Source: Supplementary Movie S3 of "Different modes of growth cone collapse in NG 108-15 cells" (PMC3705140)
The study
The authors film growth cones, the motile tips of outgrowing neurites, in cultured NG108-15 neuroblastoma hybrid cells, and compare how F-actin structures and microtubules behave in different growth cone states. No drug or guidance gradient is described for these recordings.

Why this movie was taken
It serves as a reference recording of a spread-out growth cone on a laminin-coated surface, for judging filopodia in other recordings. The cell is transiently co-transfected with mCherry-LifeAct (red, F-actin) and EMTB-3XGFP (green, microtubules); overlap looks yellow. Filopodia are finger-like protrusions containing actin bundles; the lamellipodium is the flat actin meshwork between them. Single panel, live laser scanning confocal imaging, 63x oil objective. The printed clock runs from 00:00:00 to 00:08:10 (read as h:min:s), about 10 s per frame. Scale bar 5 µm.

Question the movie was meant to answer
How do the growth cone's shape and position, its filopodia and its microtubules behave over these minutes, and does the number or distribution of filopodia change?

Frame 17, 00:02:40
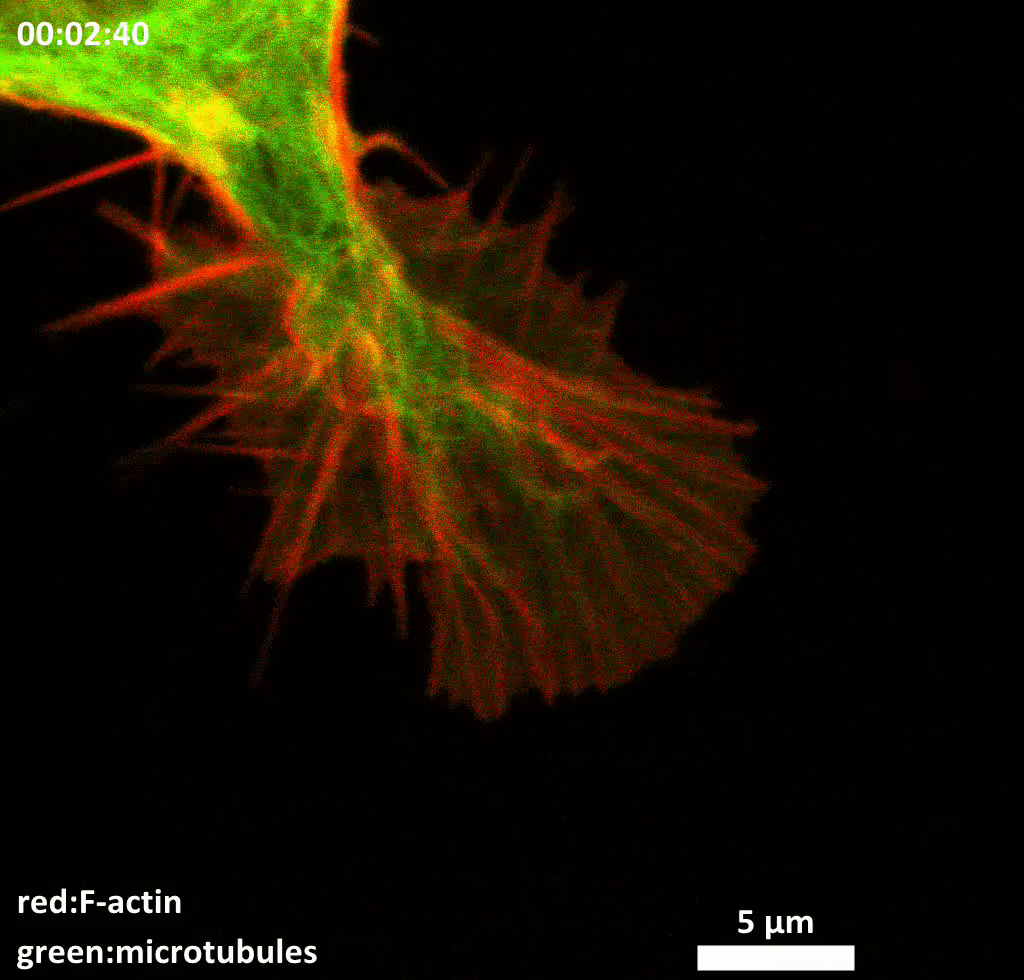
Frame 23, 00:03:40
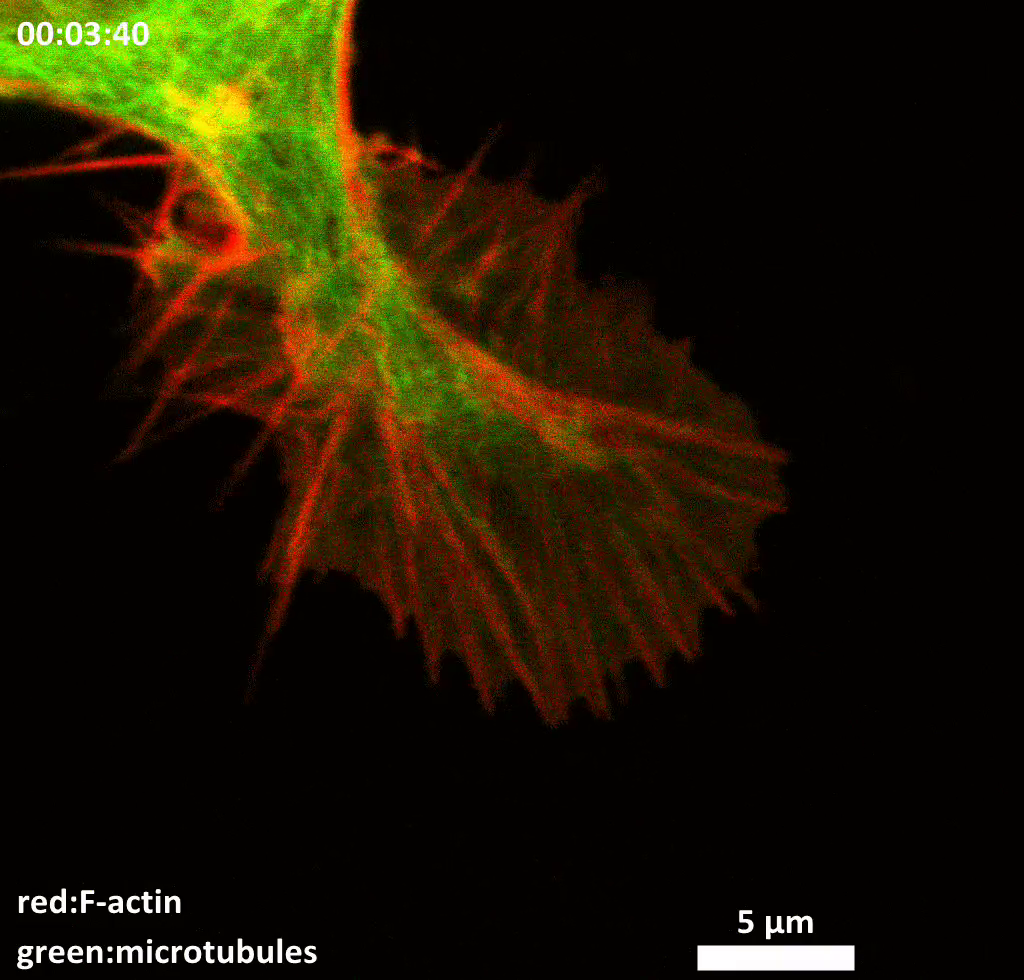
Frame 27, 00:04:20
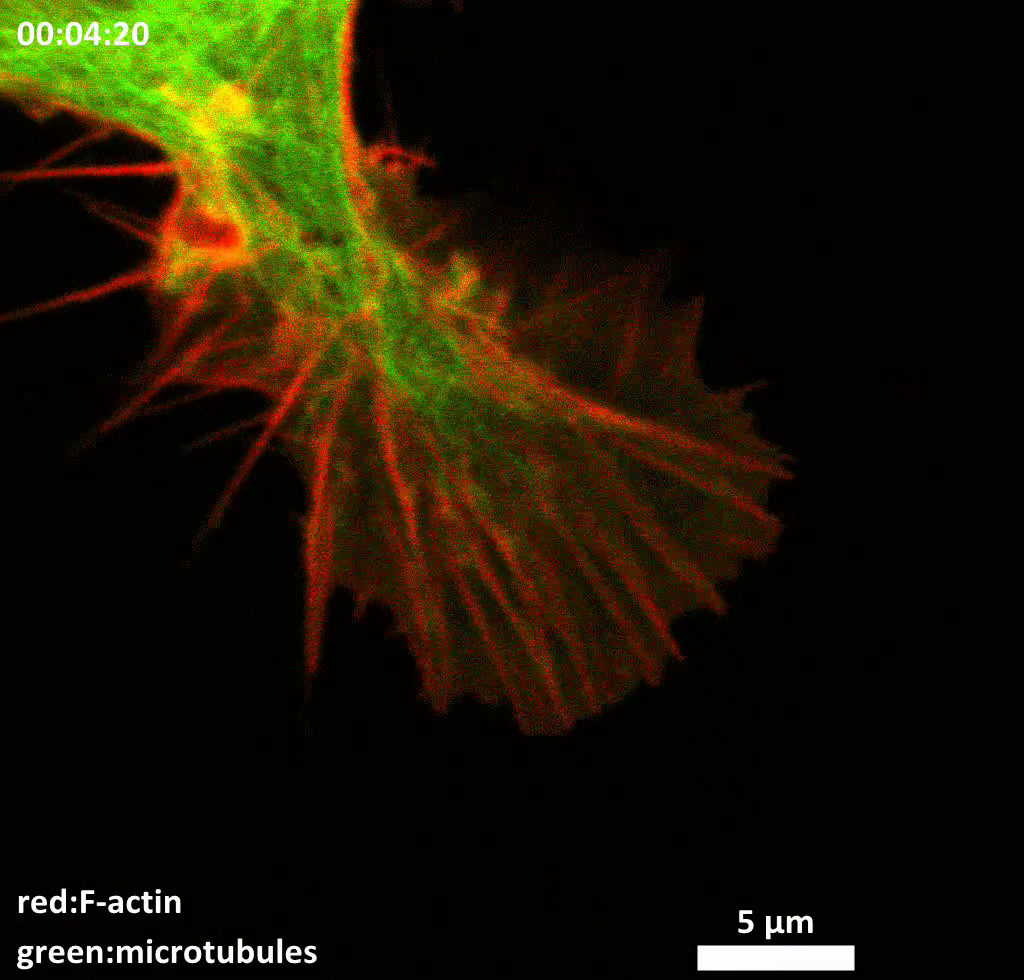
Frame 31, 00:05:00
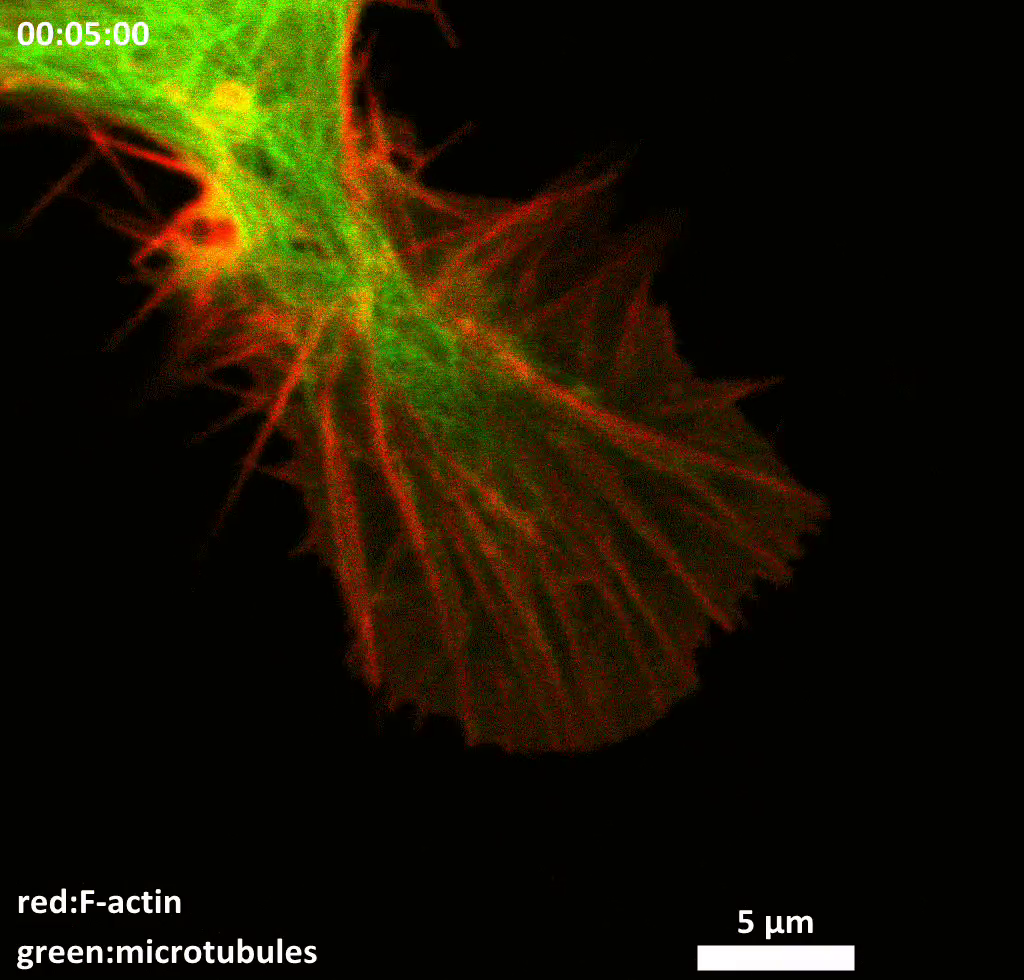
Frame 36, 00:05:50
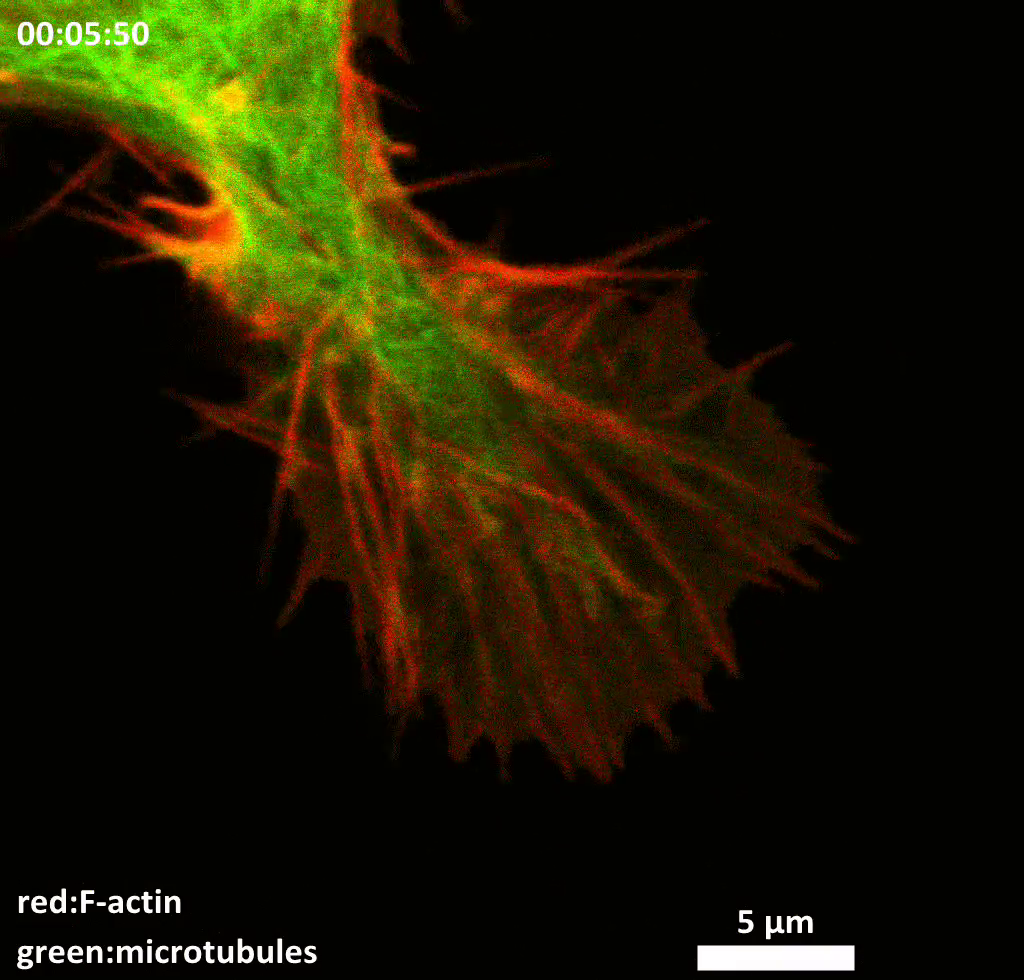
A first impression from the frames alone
Crossed filopodia and veil enclose a ring that fills with F-actin and persists with an EMTB-positive rim. Seen: crossing filopodia and a scrap of veil enclose a dark gap by about 2:40–3:10. LifeAct fills it by 4:20, giving a dense core with a rim carrying both markers, from which fork-like processes extend by about 5:50. The core lasts to the end while nearby protrusions turn over. Inference: self-contact between filopodia may create an enclosed membrane pocket, a cup-like ruffle or a stable adhesive node, and the EMTB-rich rim suggests microtubules reach it. It later lies at the root of the bundle that lengthens over the neck-flank sheet, so it may work as a protrusion-organising site.

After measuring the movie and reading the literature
Gap between crossing filopodia fills with lasting actin
In one filmed growth cone, a gap framed by two crossing thin cell fingers filled with actin within about a minute and a half and became a dense lump with little microtubule label that lasted to the end, but almost no other gap in the same cell did this.

What cannot be tested comes first: this is a single-plane film with no membrane or adhesion label, so whether the filopodia touch, seal a pocket or anchor anything is unknown. It is also one event in one cell.

The event itself is real. At the neck of the growth cone a filopodium from the neurite flank crosses another, and with the neurite edge and a scrap of veil they frame a dark triangle. Its actin-poor area falls from 1.5 µm2 at 3:00 to nothing at 4:00. Actin rises first in the corner against the neurite, already before the triangle closes, and reaches the centre later, while the neurite interior does not change. A compact patch of about 1 µm2 remains, as poor in EMTB as the EMTB-poorest actin elsewhere, while EMTB signal doubles in the tissue around it. It is the most lasting patch of its kind in the second half of the film. The border does not stay a ring: it opens into a fork and ends as a notch. The later neck bundle starts elsewhere.

Does framing by filopodia cause this? The counts speak against it. Of 35 gaps in this movie that could be followed after closing, only this one left a core; with a stricter threshold, 1 of 16. In MOESM6 a loop of joined filopodia stays empty in the frames viewed, while a separate corner is filled by a veil. In the other two-channel movies 1 of 19, 2 of 14 and 3 of 29 gaps met the criterion; the strongest, in MOESM3, is a shrinking cone condensing its actin, and the rest were not checked by eye.

The best account is lamellipodium-like filling of a filopodium-neurite corner, then thickening of the flank around a dense actin patch. The same count also limits this account, because ordinary filling rarely leaves such a patch; an upright cup or wall is the main rival. The EMTB rim is mostly diffuse and does not show that microtubules enter.

The source paper uses this movie only for constant filopodia number and describes no such event; five of its eight figures were opened and none shows it. Its own fold collapse, where merged filopodia form dense actin confining microtubules, is the nearest known result. What is new is a single sequence at a different place, of modest interest.

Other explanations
1. An upright actin wall, cup or ruffle at the notch (about 20%). For: rounded green void with sharp walls and open mouth; late blur of the neurite edge; rarity of the core. Against: red fills the void instead of outlining it in frames 34-50. Needs a z-stack; none exists.
2. Filopodial self-contact makes a sealed pocket that is then filled (about 5%). For: triangle closes before filling ends. Against: red rises before closure; loop in MOESM6 stays empty; 1 of 35 gaps leaves a core. Crossing and contact cannot be told apart in one plane.
3. Podosome-like or stable adhesive node (about 5%). For: over 5 min, 1 µm drift. Against: about 1 µm2 is large for one podosome (general knowledge); no adhesion label to test it.
4. Local contraction condensing actin, as in MOESM3, where gaps beside the shrinking cone end as a dense EMTB-poor actin mass (about 3%). Against: this growth cone stays spread and the neurite widens.
5. Overlap in projection, clipping, bleed-through or focus (about 2%). Against: smooth rise, flat reference, green lowest where red is highest.

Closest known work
PMC3705140 (opened), nearest: same cells and labels; folding and merging filopodia build dense actin that confines microtubules. Same: dense EMTB-poor actin made where filopodia meet. Differs: rim of a collapsing cone, not the neck of a spread one; no gap filling.
PMC8185649 (opened in passages): WAVE complex at saddle-shaped membrane, proposed to let endothelial cells seal transcellular holes with actin. Same: actin closing a gap bordered by one cell. Differs: endothelial holes, no filopodia, no lasting core in the passages read.
PMC8916118 (opening of abstract only): actin at the base of axon branch sites; no closing gap.
PMC5481797 (opening of abstract only): circular dorsal ruffles, travelling fronts; ours stays at one place on an edge.
Left as new: only the order of events in this one case, a framed neck gap that fills from the neurite side and leaves a lasting EMTB-poor patch. Work on self-contact elimination by membrane fusion is recalled from memory; it was not found and is untested.

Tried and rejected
Framing as sufficient cause: rejected, 1 of 35 gaps here (1 of 16 at the stricter threshold) leaves a core and the MOESM6 loop stays empty. Same event in MOESM3: the automatic hit is contraction of the whole cone. Bleed-through: rejected. General brightening: reference flat during filling, though whole-frame green rises about 25% later, which may add to the rim's rise. Core as root of the neck-flank bundle: rejected. Closed ring to the end: rejected. Not used: hole size in green, which failed in most frames; spot tracking before frame 20, which lands on filopodia; the first gap count, cut off in printing. Scale in the other movies was estimated by eye from the displayed bars, so the area limits there are approximate. Microtubules entering the rim: not decidable.

